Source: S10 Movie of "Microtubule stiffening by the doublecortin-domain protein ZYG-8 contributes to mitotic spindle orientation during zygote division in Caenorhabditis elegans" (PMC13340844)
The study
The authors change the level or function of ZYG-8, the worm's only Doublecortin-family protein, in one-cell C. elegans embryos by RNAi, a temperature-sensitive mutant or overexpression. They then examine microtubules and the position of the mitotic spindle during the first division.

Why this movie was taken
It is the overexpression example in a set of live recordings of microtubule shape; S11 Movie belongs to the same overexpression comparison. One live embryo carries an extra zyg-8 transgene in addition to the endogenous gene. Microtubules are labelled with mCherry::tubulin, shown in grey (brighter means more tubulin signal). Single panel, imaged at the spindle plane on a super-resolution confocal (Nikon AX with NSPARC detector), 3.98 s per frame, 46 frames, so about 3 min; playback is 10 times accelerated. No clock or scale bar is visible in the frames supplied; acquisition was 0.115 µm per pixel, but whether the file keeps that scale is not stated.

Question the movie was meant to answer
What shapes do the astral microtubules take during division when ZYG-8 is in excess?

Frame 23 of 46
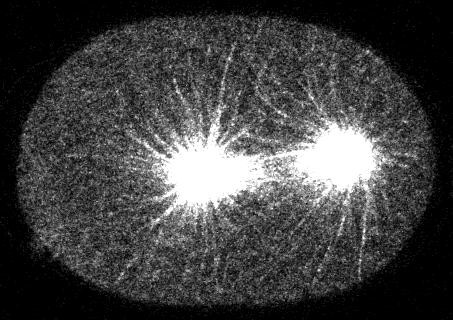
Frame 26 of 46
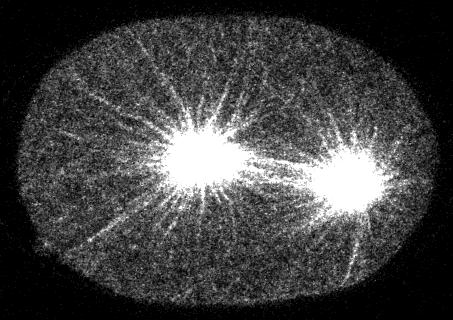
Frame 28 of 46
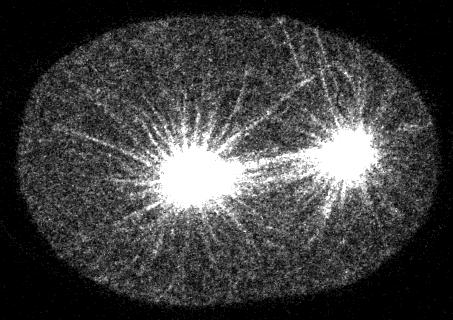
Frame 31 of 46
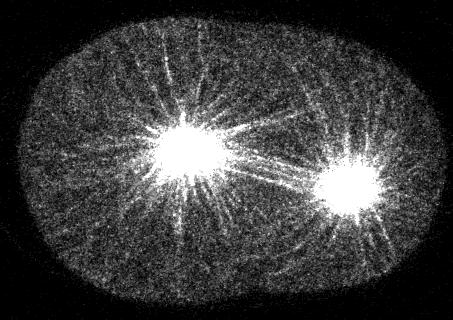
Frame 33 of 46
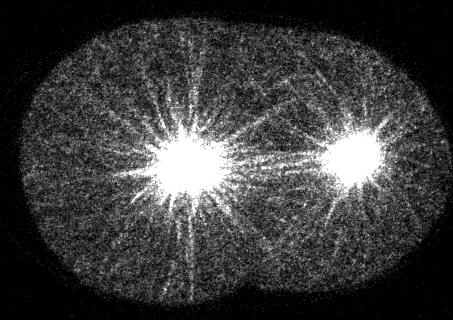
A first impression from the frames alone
A long anterior fibre track pivots with the rocking spindle and ends at fibres of the posterior aster, as if the asters were linked outside the midzone. Seen: in frames 28, 30, 31, 33 and 34 the anterior aster sends a long fibre toward mid-cell on the same side, ending at or near a posterior astral fibre; frame 29 is blurred there. By eye its angle follows the spindle: steep in 28, shallow in 31 when the posterior pole is down, steep again in 33, with a swing close to the spindle's own tilt. It is straight in 28, sinuous in 30 mid-swing, almost straight in 31, and kinked at its tip in 34. Known: astral microtubules usually turn over in seconds, and antiparallel microtubules can be crosslinked. Inference: about 24 s on one co-rotating track suggests a bundle or inter-aster overlap that is loaded as the poles swing. This goes beyond the notes, which treated each bend as a separate case of one fibre or an overlap. Successive microtubules leaving the same face of the aster would also co-rotate, so the tip contact is the key evidence.

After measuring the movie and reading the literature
A mid-cell fibre turns with the rocking spindle
In one dividing worm egg, a fibre track pointing from one spindle pole toward mid-cell can be followed for seven frames (about 24 seconds) while the spindle rocks, but the measurements give no support for its tip being attached to fibres from the other pole.

The test that a link between the asters most needs, tip contact, came out null in 7 of 7 frames, and tension, polarity and depth cannot be tested in this file.

As the first worm division proceeds, the spindle rocks and its two asters swing. The first reader saw one long fibre from the anterior aster pivot with the rocking and end on posterior fibres, and proposed a link beside the central spindle.

The fibre is visible in 7 of 7 frames from 28 to 34, including the previously unseen 32; 29 is blurred and 33-34 are dim. No matching long fibre is seen in 27 or 35. Its base angle follows the spindle with slope 0.79 (r = 0.86, seven frames), or 0.60 once a drift toward the spindle axis is allowed. It is S-shaped in 30, and 122-128 px long from 30 to 34. That it is one object is inferred.

At the tip, a posterior-directed line is no stronger than at random nearby points: p = 0.30-0.78 in six frames, 0.08 in frame 30, where a crossing is clear by eye, so the test is weak. Tip movement does not decide: turning rigidly with the anterior aster leaves 7.9 px per frame, following the posterior pole 8.2 px.

Persistent tracks are not special to excess ZYG-8. A 24 s equator-facing track beats shuffled frames in 17 of 20 aster sides over five movies, 10 of 12 of them in the three controls, but also in 8 of 20 lateral sides. For this sector the best window starts at frame 40, after most rocking, so it does not validate frames 28-34. Spindle coordinates fit better than cell coordinates in 16 of 16 sides at 4 s and 14 of 16 at 8 s, losing in this very sector; the central-spindle edge may contribute. A longer life of equator-facing fibres did not survive better controls.

At about 70%, these are ordinary astral microtubules, single, bundled or successive, carried round by their aster. A crosslinked overlap is about 10% likely. The source paper, in passages read, describes no such link and places SPD-1 away from astral microtubules; Fig 5 shows bent fibres only, and S10 Fig was not supplied. The nearest paper opened describes load-bearing overlap in the central spindle. What remains new is one described track.

Faster frames, depth and a plus-end marker would decide.

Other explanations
1. Antiparallel crosslinked overlap between asters carrying load (first reader). For: near-constant tip-posterior pole distance (77-88 px); visible crossing in 30 and branch in 34. Against: contact at chance in 7 of 7 frames, in a weak test; anterior rotation fits the tips equally well. Load, polarity and depth are untested. The source paper says SPD-1 is absent from astral microtubules and its depletion leaves oscillations unchanged. About 10%.

2. Tips stop at the posterior aster's edge (catastrophe or steric limit) without attachment. For: stable tip distance. Against: no plus-end marker. About 10%.

3. Parallel bundle from the anterior aster; counted within the best explanation. For: bright base in 31-32. Against: the source paper cites electron microscopy that found no bundles in spindle or astral microtubules near the poles. Not excluded.

4. Artefact, or unrelated fibres joined by eye. Scan shear could bend a moving fibre by at most about 2 deg (my estimate; scan timing unknown), too little for the S shape alone. Pole positions change every frame, so frames are not repeated, and the fibre lies outside the saturated mass. About 10%.

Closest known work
PMC4557309 (opened by keyword), nearest: the C. elegans central spindle is an antiparallel overlap under cortical pulling load, reinforced by PRC1-centralspindlin; its abstract calls it the only structure linking the two spindle halves. Same: a link between poles under load. Differs: midzone, not fibres beside it.

PMC10634869 (opened by keyword): midzone overlap and KLP-19 in C. elegans; KLP-19 not detected on astral microtubules; after SPD-1 depletion astral microtubules are presumably bundled by the contractile ring at the furrow tip. Same: astral microtubules gathered between asters. Differs: later, at the furrow.

PMC6616649, PMC6200392 (abstracts only): purified PRC1 and KIF4A, mechanism only. PMC10911390 (abstract only): aster mechanics in Drosophila explants.

Left as new: only the description of one track followed through about one rocking cycle. A link beside the midzone would be new but is not shown. From memory, not tested: equatorial microtubules outliving polar ones in other cells.

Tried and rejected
Persistence by correlation: without shifts the inter-aster sector looked far more persistent than outer sectors. With shifts, a long-lag null and a sector clear of the central spindle, the gap shrank: 0.24 v 0.14-0.18 at 4 s, no significant difference at 20 s; in the S5 mutant there was no advantage at 4 s (0.28 v 0.28-0.35). Reliability also differs by sector. I do not claim that equator-facing fibres live longer.

Tip follows the posterior pole: suggested by some automatic tips, setting-dependent, matched by rigid anterior rotation for eye tips.

Straight posterior rays for tip contact: inadequate for curved fibres; replaced by a local-line test, also null.

Track search in cell-fixed coordinates: profiles were built but not scored, so that search shows persistence, not co-rotation.

Late lower arc in 43-46 and arches in S11 frames 42-46: seen by eye at another time and side; not evidence about 28-34.

Not run: S6 scoring; any test of depth, polarity, plus ends or tension, which the file cannot give.

